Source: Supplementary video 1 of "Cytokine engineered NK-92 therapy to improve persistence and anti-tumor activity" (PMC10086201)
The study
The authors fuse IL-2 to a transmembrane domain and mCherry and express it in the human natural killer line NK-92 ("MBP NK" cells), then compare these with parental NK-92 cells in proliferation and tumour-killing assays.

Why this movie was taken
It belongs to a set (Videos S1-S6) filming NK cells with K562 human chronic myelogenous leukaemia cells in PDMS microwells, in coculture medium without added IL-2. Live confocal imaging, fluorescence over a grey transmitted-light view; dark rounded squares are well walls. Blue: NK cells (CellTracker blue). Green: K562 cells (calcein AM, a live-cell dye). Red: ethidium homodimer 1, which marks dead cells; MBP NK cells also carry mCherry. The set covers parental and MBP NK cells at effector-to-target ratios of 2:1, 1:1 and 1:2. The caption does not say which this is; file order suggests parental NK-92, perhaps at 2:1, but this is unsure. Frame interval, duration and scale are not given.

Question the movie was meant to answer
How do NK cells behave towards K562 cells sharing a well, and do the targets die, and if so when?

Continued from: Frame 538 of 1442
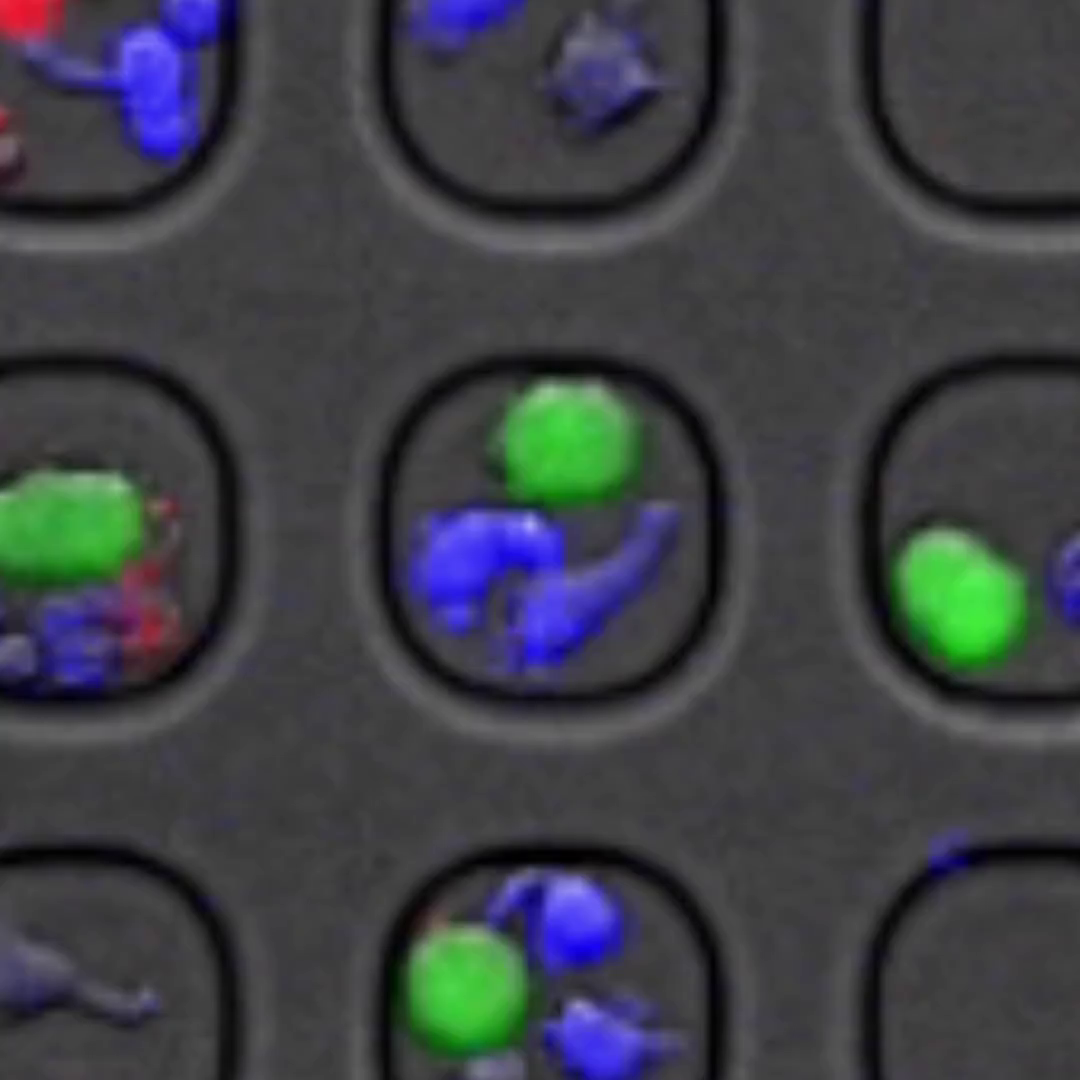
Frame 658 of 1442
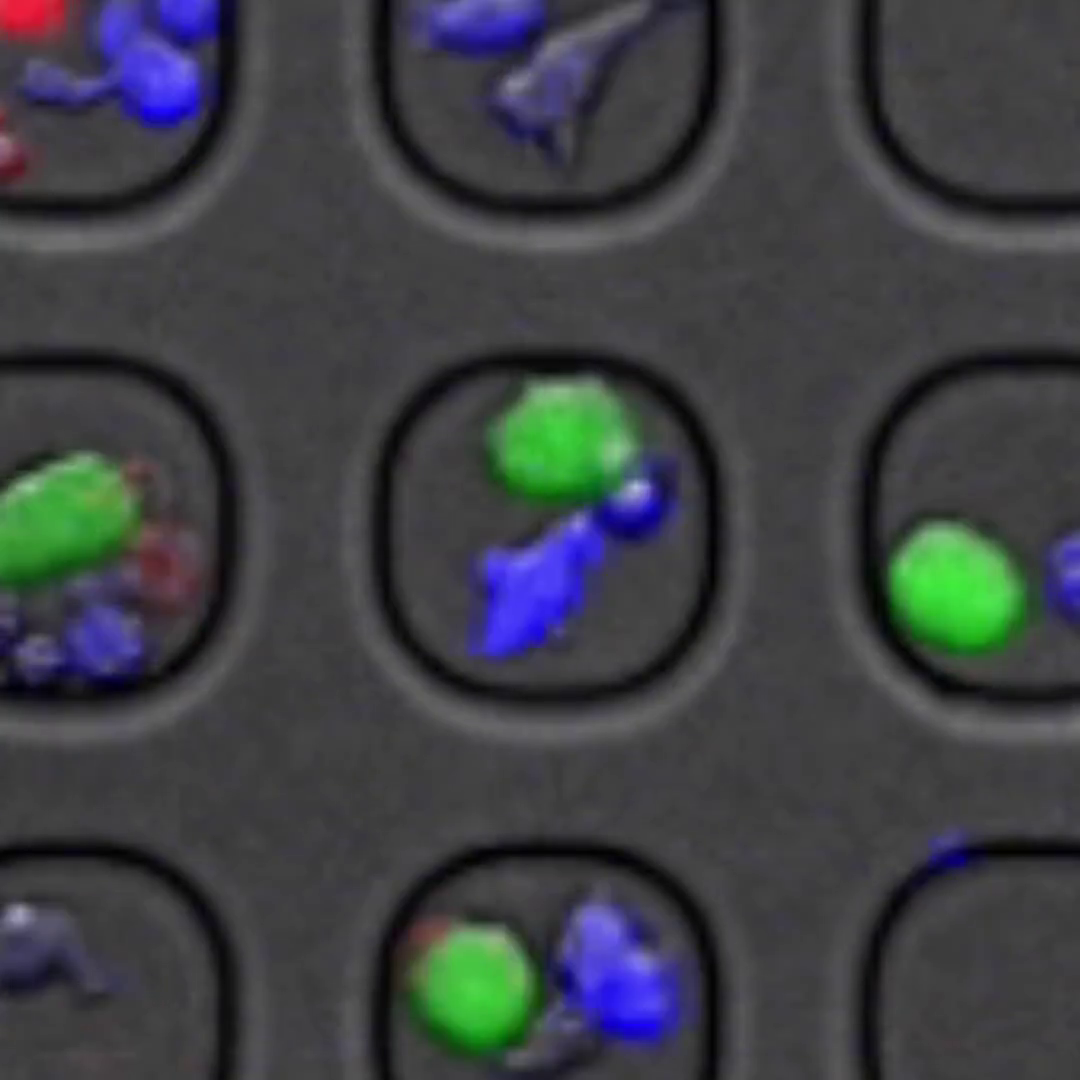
In the central well, an NK cell has reached the target again, this time the partner. This cell, which I called polarised away, drew its body along its thin process toward the K562 cell, stretched between target and wall, then contracted into a small refractile ball at the target's edge, so that process was more likely an anchor or leading extension than a rear tail. The other NK cell, which lay close under the target around 562, stretched up to join them. The target's outline is rougher and a bright spot marks the contact, but it keeps calcein without clear ethidium entry, so this is adhesion, perhaps an early synapse, not lysis.

Below, the tether failed: its tip lingered as a bead while the body retreated, and both NK cells gathered beside the target, then drew back. The ethidium-range patch persists at the target's margin, still outside its intact, calcein-filled body.

The faint NK cell above has regrown a long process, so lost CellTracker did not mean death. The two-lobed K562 cell is a single oval again, arguing against division.

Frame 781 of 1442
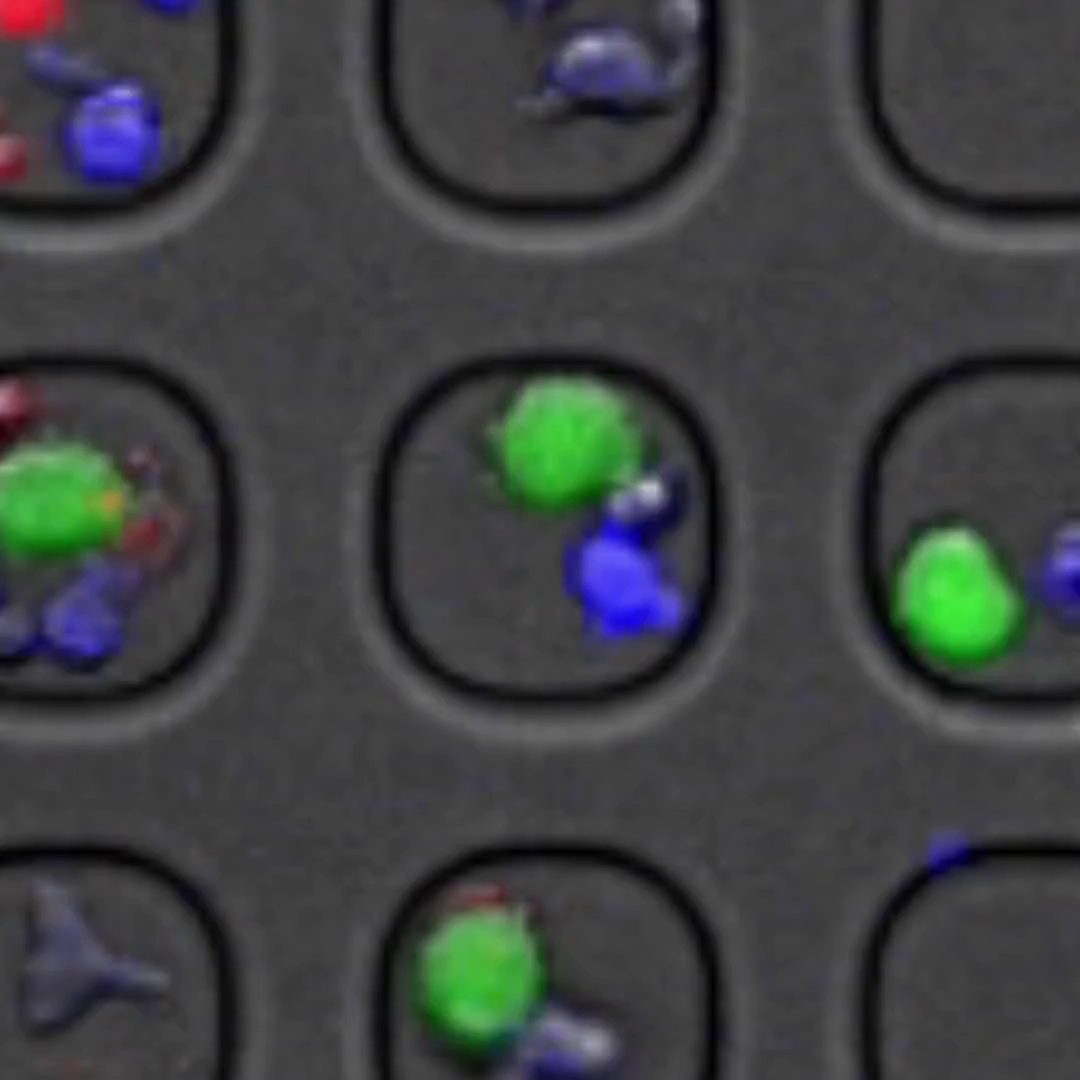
In the central well, the NK cells have held their longest contact with the target so far, yet it survives. The small NK cell stays wedged between the K562 cell and the wall: it extended a process along the target, elongated, and is now a small, irregular, refractile body. It has lost most of its CellTracker signal. Its continued reshaping and lack of ethidium argue against death, and because NK cells elsewhere have faded as well, one of them with no target in view, dye loss is probably not contact injury. Its partner pressed close beneath the target, then swung back toward it, so only one contact lasted. The target has fine surface projections but no ethidium entry, and its calcein is only as slightly lower as in the other K562 cells, so nothing marks it as injured.

Below, the NK cells have moved back against their target's underside and have now also dimmed sharply; the target keeps calcein. Beside the earlier deaths, the K562 cell has rounded up and an ethidium-range spot overlaps its edge. This could be local damage, but overlying debris is likelier while calcein fills the cell. The dim NK cells elsewhere keep changing shape, so they remain alive.

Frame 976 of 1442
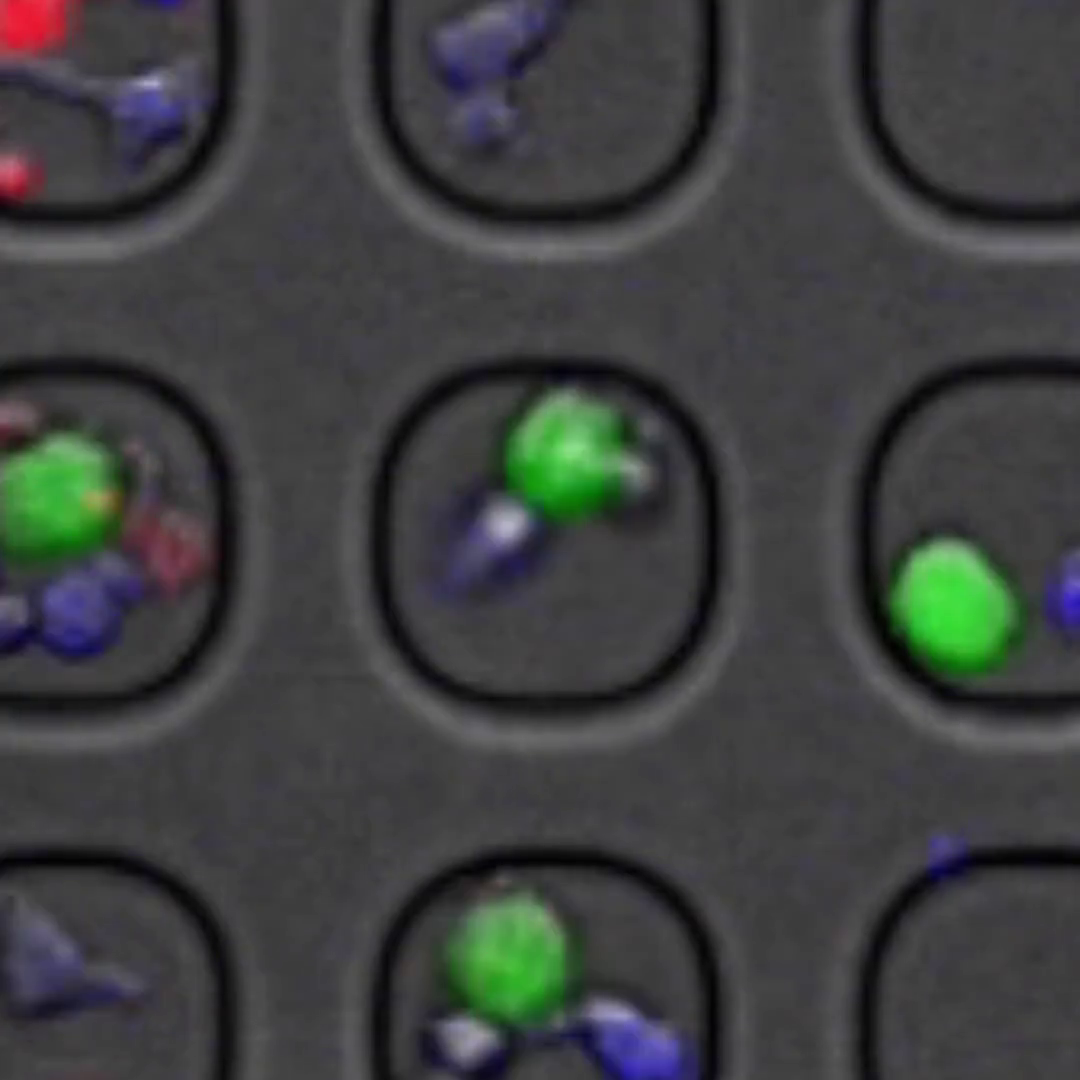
In the central well, both NK cells now engage the target together, the most extensive contact there so far. The brighter partner reached the K562 cell with a tapered front, while thin NK material spread around the target's far side. NK bodies then lay against or over the target and on opposite flanks, a probable adhesive, actin-driven conjugate. As they closed in, the target's calcein fell and turned patchy, but it has largely returned without ethidium entry. Overlying NK cells or lifting out of focus therefore fit better than lysis. The K562 cell looks slightly smaller and has a bright patch, so mild stress is possible. The partner's CellTracker dropped abruptly and stayed low; leakage, thinning or defocus could explain this.

Below, the NK cells separated and now flank their target's underside, joined by a thin bridge; the target keeps calcein and its ethidium-range patch has faded. Beside the earlier deaths, the ethidium-range spot has stayed at the K562 cell's edge without spreading, favouring attached debris over progressive injury.

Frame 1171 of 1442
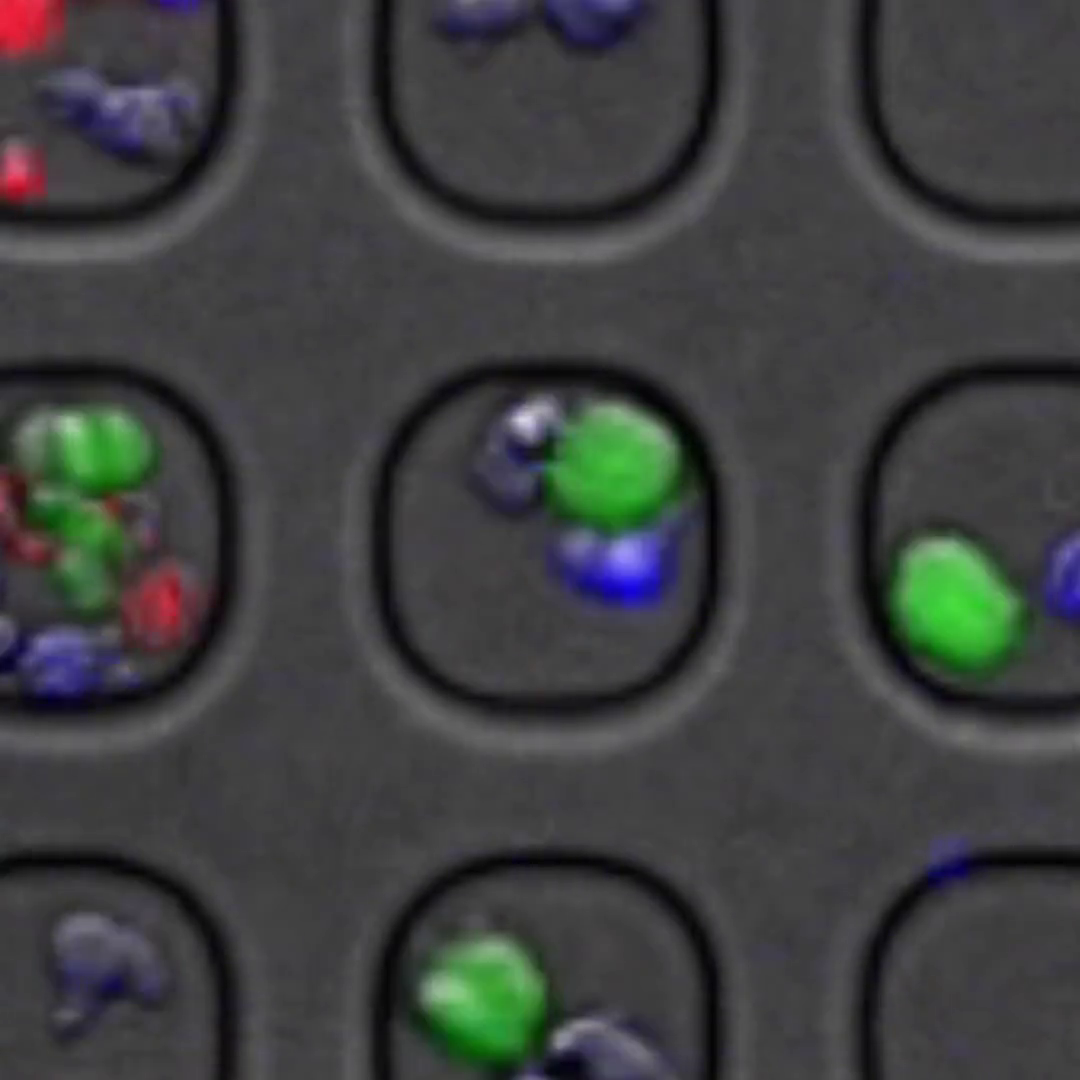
The K562 cell beside the earlier deaths is now coming apart, the first strong sign of target death in this movie. It stayed compact for most of the interval, put out a small calcein-filled lobe, then quickly became several lobes and dimmer pieces interleaved with ethidium-range material. Retained calcein suggests membrane-enclosed blebs, so apoptotic fragmentation, perhaps through granzymes and caspases, fits better than immediate lysis; division would not readily give so many unequal pieces. Rounded NK cells lay beneath it beforehand, but they cannot be proved responsible. A nearby ethidium-range body brightened, though its owner is unclear. My preference for harmless attached debris at this cell's edge is now less secure, since that spot may have marked early injury.

In the central well, the partner's CellTracker signal recovered, making defocus likelier than leakage. It now cups the target's underside, while the faint NK cell has moved to the opposite flank. That target is smooth and calcein-filled, weakening my suggestion of stress. The target below also survives.

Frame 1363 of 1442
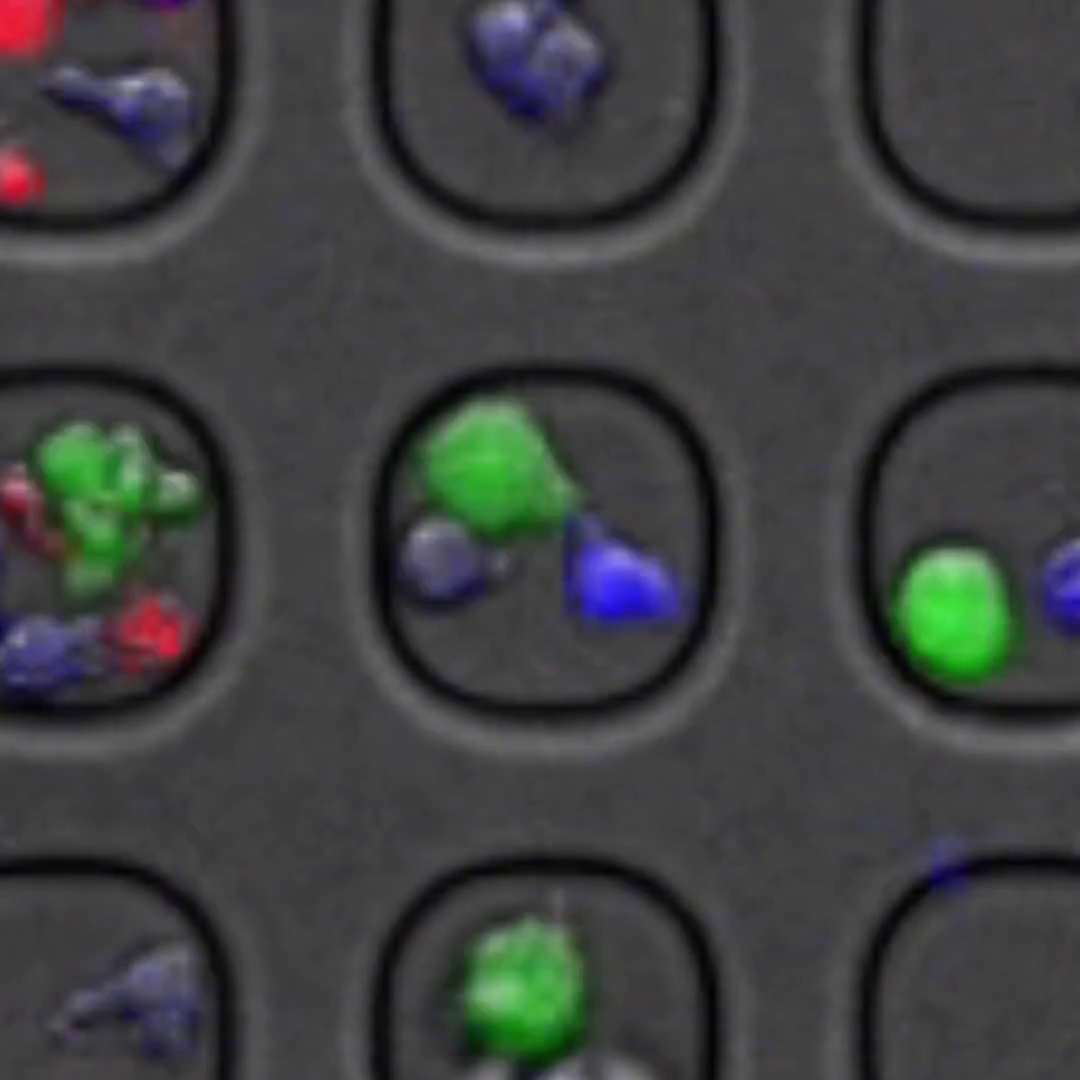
The bright NK cell in the central well now holds its target by a narrow tether that appears to bear force. After backing off the K562 cell's underside, it re-contacted through a prong, and the target drew out into a pear shape with its tip toward that prong. When the NK cell rounded up and a gap opened, the tip shortened; the renewed link brought it back. Integrin adhesion pulled by NK actomyosin probably explains this, though the K562 cell could be extending its own protrusion. The faint NK cell has worked around to another flank. Calcein and CellTracker dipped together early and recovered, again favouring defocus over injury, and this target survives.

Beside the earlier deaths, the K562 remains have become a cluster of small, calcein-filled lobes. Their persistence supports apoptotic blebbing with membranes still sealed; ethidium-range material remains alongside them, so terminal lysis is not shown.

In the well below, NK cells repeatedly reposition around a target that also keeps calcein.

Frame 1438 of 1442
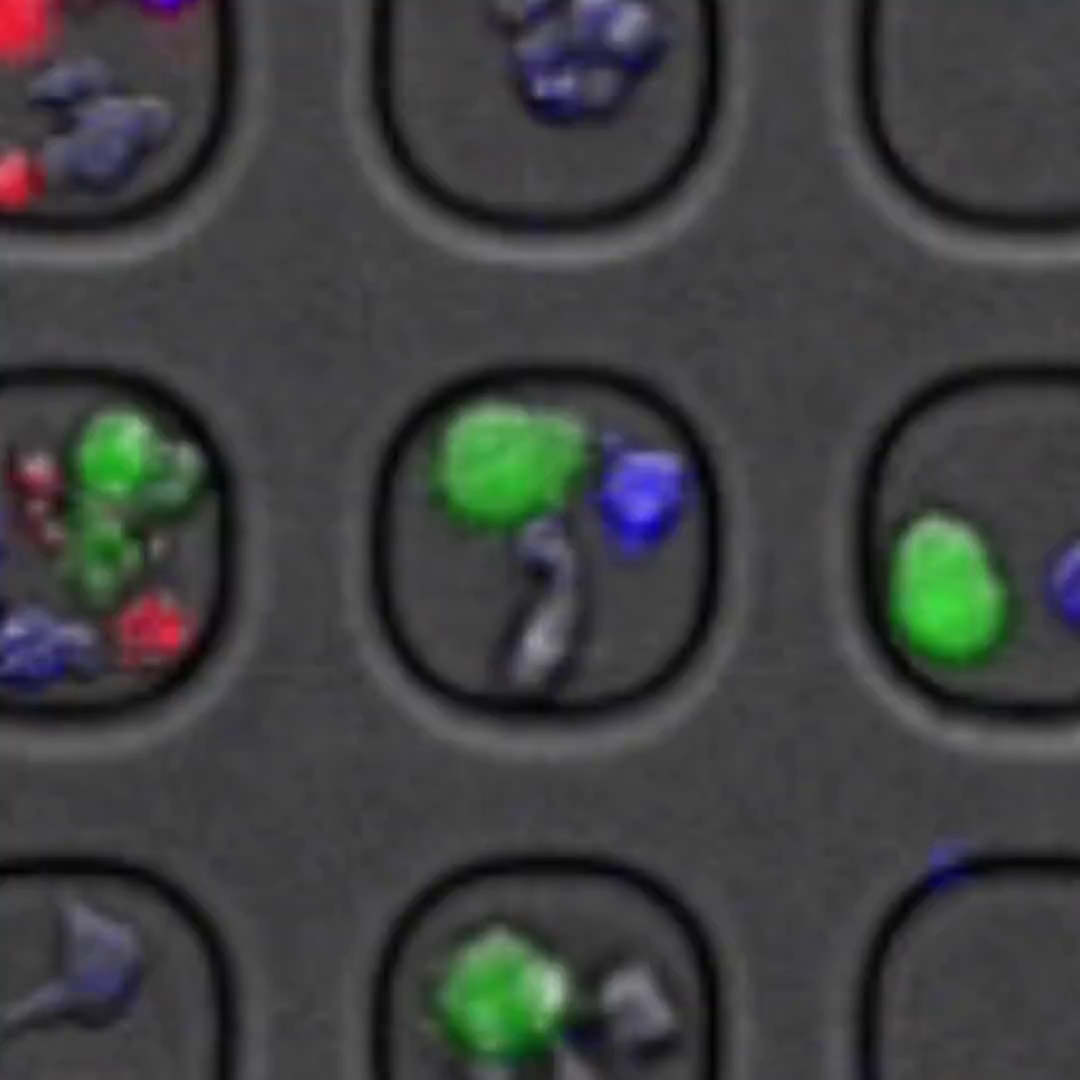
The bright NK cell in the central well probably keeps pulling on its target without killing it. As it moved along the wall, the K562 cell's tip swung to follow, shortening and sharpening again on the way, which strengthens the case for a tether over an independent K562 protrusion. The NK cell has now rounded up with only a fine process toward the target, whose tip has broadened into a blunt shoulder. The faint NK cell has stretched from a ball into a sinuous body linking the target's underside to the wall, so it remains motile despite having lost most of its CellTracker.

Beside the earlier deaths, the dying K562 cell's lobes have consolidated unevenly: one stays calcein-bright while others dim, so individual blebs may be losing membrane integrity, as in late apoptosis.

The target below has an NK cell shifting to its flank, and it survives, like the neighbouring K562 cell. In this view, then, contact was frequent, but only one of the four K562 cells followed visibly died; bright ethidium-range bodies also persist at the edge of the upper-left well, their identity unknown. This movie alone cannot blame missing IL-2.

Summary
NK-92 cells find K562 cells by crawling and probing, and should kill them through a synapse that delivers perforin and granzymes. Here they searched actively, but most contacts were narrow and reversible. In the central well, an NK cell touched its target at frame 100 and had let go by 124. Contact lasted longer from about 658, and by 976 both NK cells engaged the target, which stayed calcein-filled. From about 1219, one NK cell apparently drew the target into a point through a tether. In the well below, NK contact began at frame 1 and recurred throughout without lysis.

The only K562 death that can be followed occurred beside earlier dead material. That cell stayed compact until about 1100, put out a lobe at 1120 and was in pieces by 1144; at 1438 it was a cluster of unequally bright lobes, suggesting apoptosis. An NK mass there had beaded earlier, probably by blebbing. A cell-sized ethidium-range body appeared in that well at 244 and brightened as the K562 cell broke up, and bright dead bodies came into view at the edge of the upper-left well from about 490; their owners are unknown. Nearly all motile NK cells lost CellTracker yet kept reshaping. The file holds only 60 distinct images, each repeated about 24 times, and no interval is given, so brief events between images could be missed.

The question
Partly answered. NK cells approach, touch, release and revisit K562 cells, as frames 100, 124, 658, 781, 976 and 1363 show. Of four K562 cells followed, one visibly died; the other three still held calcein at 1438. NK cells lay nearby before that death, but no lytic synapse or degranulation is visible. Contact without killing is not unusual: in another microwell study about 75% of resting primary NK cells did not kill K562 [PMC4820656], although IL-2-cultured NK-92 cells can kill several K562 cells each in 8 hours [PMC8976335].

The companion movies show that these dyes can report lysis. In Videos 4-6 almost all calcein-filled area disappears (over 85%, and completely in two) while whole K562 cells fill with ethidium; here it barely changes after the first step (about 5%). Videos 2 and 3 resemble this movie in keeping many calcein-filled K562 cells beside motile NK cells. The two groups probably differ in NK type, but their conditions are not labelled, the later set was imaged against a brighter background, and no K562-only wells are shown. NK cells in all six movies give equally low signal in the ethidium/mCherry range, so lack of visible mCherry does not identify them as parental. The movies therefore cannot show that missing IL-2 limits killing.

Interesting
First, nearly all motile NK cells lost CellTracker, at different times, including one with no target in view (343 to 490), while one central cell stayed bright. Videos 2 and 3 show similar fading. The loss does not need target contact, and its uneven timing argues against bleaching alone; efflux, leakage or thinning remain possible. I am confident of the dimming, not its cause. A genetically encoded label, transporter inhibitors and unlit control wells would help.

Second, the central target's tip followed an NK cell (1363, 1438), turning about 40 degrees as the NK cell moved about 30 degrees around it. The NK cell may pull through integrins without triggering killing; force is moderately likely. LFA-1 blockade, actomyosin inhibition and traction or membrane-tension probes could test this, alongside a degranulation reporter.

Third, the dying K562 cell broke into lobes that kept calcein, some dimming later (1171, 1438), and K562 cells in Videos 2 and 3 also break into calcein-filled beads, whereas those in Videos 4-6 mostly lose calcein and gain ethidium as whole cells. Two forms of death may be occurring, and dye-loss assays could register the first late. Fragmentation is clear; apoptosis is probable, and its trigger is unknown. A caspase-3 reporter, annexin V, granzyme B reporters, K562-only wells and perforin-deficient NK cells would separate NK-induced from spontaneous death.

